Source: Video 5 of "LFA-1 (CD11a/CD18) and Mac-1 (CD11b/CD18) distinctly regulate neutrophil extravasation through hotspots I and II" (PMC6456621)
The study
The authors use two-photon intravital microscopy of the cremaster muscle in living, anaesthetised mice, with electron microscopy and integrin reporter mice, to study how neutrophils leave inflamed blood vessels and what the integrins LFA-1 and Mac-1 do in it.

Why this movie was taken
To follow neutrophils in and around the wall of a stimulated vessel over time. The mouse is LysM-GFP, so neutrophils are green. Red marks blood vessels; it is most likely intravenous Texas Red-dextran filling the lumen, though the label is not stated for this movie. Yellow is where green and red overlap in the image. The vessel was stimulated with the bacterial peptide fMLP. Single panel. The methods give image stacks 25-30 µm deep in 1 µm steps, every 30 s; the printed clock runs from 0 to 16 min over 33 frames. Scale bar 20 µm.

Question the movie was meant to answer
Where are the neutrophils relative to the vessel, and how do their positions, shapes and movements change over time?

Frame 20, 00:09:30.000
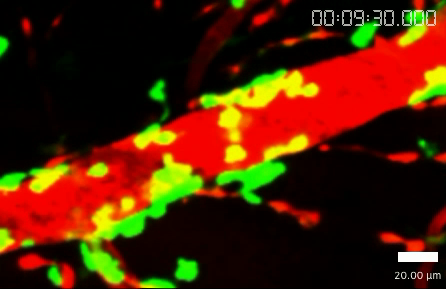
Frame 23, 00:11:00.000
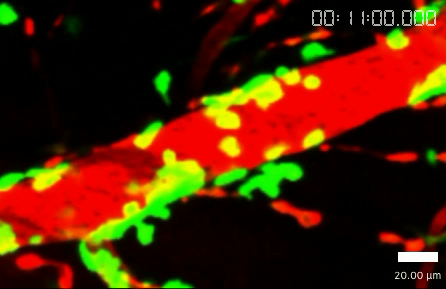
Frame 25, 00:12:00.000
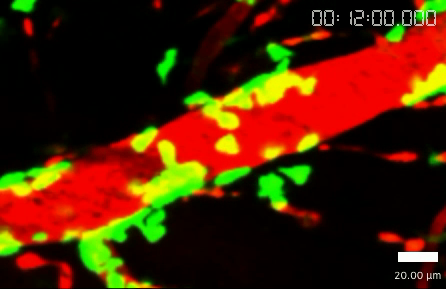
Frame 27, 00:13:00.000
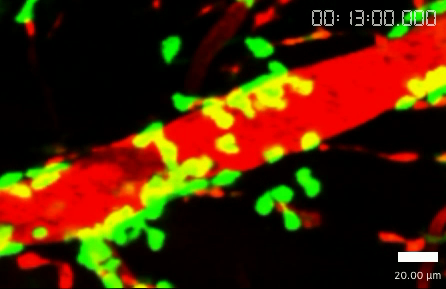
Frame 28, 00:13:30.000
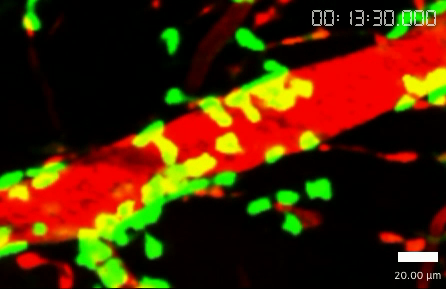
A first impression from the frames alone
A plasma-labelled segment thins and dims as extravasated neutrophils reach and crawl over it. Seen: the segment is thick and bright through about 9:00, looks thinner and duller from 9:30, is touched by the outer neutrophil mass at 11:30-12:30, and is only a faint remnant by 13:30-16:00. Another segment farther out stays bright, so general dye loss does not easily explain the change. The notes treat this segment only as a possible track. Inference: a capillary may lose plasma filling because it constricts, is plugged or is compressed. Alternatively, a dextran-laden perivascular cell may move, change shape or lose label. Dimming seems to begin before firm contact, so neutrophils may be responding to a change there rather than causing it. A small local focus shift remains possible.

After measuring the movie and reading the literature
Fading red spot is probably a focus artefact
A red-labelled spot outside the vessel seems to fade as neutrophils reach it, but it flickers in step with one other red spot about 110 µm away across the vessel, so tissue shifting in and out of the imaged depth is the likelier cause, though this could not be tested directly.

The test that would settle this, raw z-slices, cannot be run: the movie is a projection. The cause below is therefore inferred.

Seen, in one segment: neutrophils leave an fMLP-treated venule and crawl over a small red body. Its red holds at 192-223 through 9:00, drops to 148 at 9:30, is 214 at 10:00, 101 at 12:00, fully back at 217 at 12:30, then 92 at 13:00 and low to the end. The first dip comes with a 5 µm gap to the nearest neutrophil, and the full rebound comes while neutrophils overlap it. So the first reader's dimming is there, but as a reversible flicker, and contact neither starts nor fixes it.

Of 9 red objects compared with it, one, at the top edge about 110 µm away across the vessel, flickers in the same frames: r=0.89, 0 of 5000 shuffles as high, 14 of 16 steps in the same direction. The wall stub follows weakly (0.60); the other seven do not. In both flickering bodies the weak green follows the red (0.94 and 0.90). I read this as two bodies near one face of a 25-30 µm stack while the tissue shifts slightly in depth, at about 75%.

Several results go against that reading. The link is absent in frames 1-19, and without the largest steps it falls to r=0.77 with rho p=0.08. The top body fades from 4:00, before the segment. No clear counter-phase partner was found, and tissue haze does not follow the flicker. The top body has neutrophils within 3-4.5 µm in most later frames, so it is not a neutrophil-free control. The pixel-wide search failed its positive control and is not counted. Two capillary loops on a shared feed, at about 10%, would explain the same pairing; flow was not measurable.

In Video 7, the one body measured there keeps its red at 188-192 while neutrophils cover up to 2867 of its 10,256 px. That shows contact need not dim such a body, in one case only. Videos 1, 2 and 6 were only viewed.

Fig. 3d, the figure for this movie, confirms the dextran label but shows no time course and no readable depth for the segment; Fig. 1, the supplement and the passages read do not mention dimming. The nearest paper opened, PMC7187339, warns that small Z movements give false positives in intravital imaging. Nothing biological is left as new. What the body is, and whether a slow true loss lies beneath the flicker, remain untested.

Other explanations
1) Capillary plugged, compressed or constricted (about 10%). For: 30 s on-off changes fit intermittent filling, and the two bodies could share one feed, which would also explain 2 of 9 flickering. Against: weak green follows red in both, and partial profiles recur in place. Flow was not measurable.
2) Perivascular cell moves, lyses or loses label in response to neutrophils (about 7%). For: f27-33 never return to full, and both flickering bodies have neutrophils near them. Against: full recovery at f26, first dip with a 5 µm gap, synchrony across 110 µm, and 1 of 1 measured body in Video 7 overlapped without dimming.
3) Local deformation pushed by crawling neutrophils (about 5%). It would shift one body in depth but not both in the same frames.
4) Neutrophils engulf red material (about 1%). The yellow neutrophil at f33 is also what projection overlap gives.
5) Bleaching, dye loss or display rescaling (about 2%). Lumen and lower-right segment steady; bleaching does not reverse.

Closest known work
PMC7187339 (opened at chosen passages): review of motion artefacts in multiphoton intravital imaging; says small XY or Z disturbances can give false positives not caused by biology. Same class of artefact; this movie, cremaster red bodies and paired flicker are not in the passages read. PMC9672103 (opened at chosen passages): cremaster neutrophils move toward perivascular mast cells; about 70% of exit hotspots within 10 µm of a mast cell, under 20% near macrophages; no dimming body in the passages read. PMC7318612 (abstract opening only): z-motion correction in awake mouse brain. PMC5976979 (abstract opening only): permeability in cremaster. Nothing biological is left as new; what is left is only the note that this movie contains such a likely artefact.

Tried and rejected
Lateral drift (at most 0.2 px). Global red loss. Background haze as depth readout: frame-to-frame changes do not correlate with the segment (rho -0.11 to 0.18 for three regions, -0.28 for the fourth), which goes against a simple whole-field shift. Lower-wall position: change correlation 0.62, p 0.017, but no level correlation and shifts mostly below 1 px. Blind pixel search: failed its positive control, not used. Object re-count by one threshold: merged most bodies with the vessel and gave only 3 objects, not used; the count of 9 comes from the boxes in a check. First Video 7 traces used fixed masks and drifted; replaced by the registered trace. SEG box sums replaced by masked means.

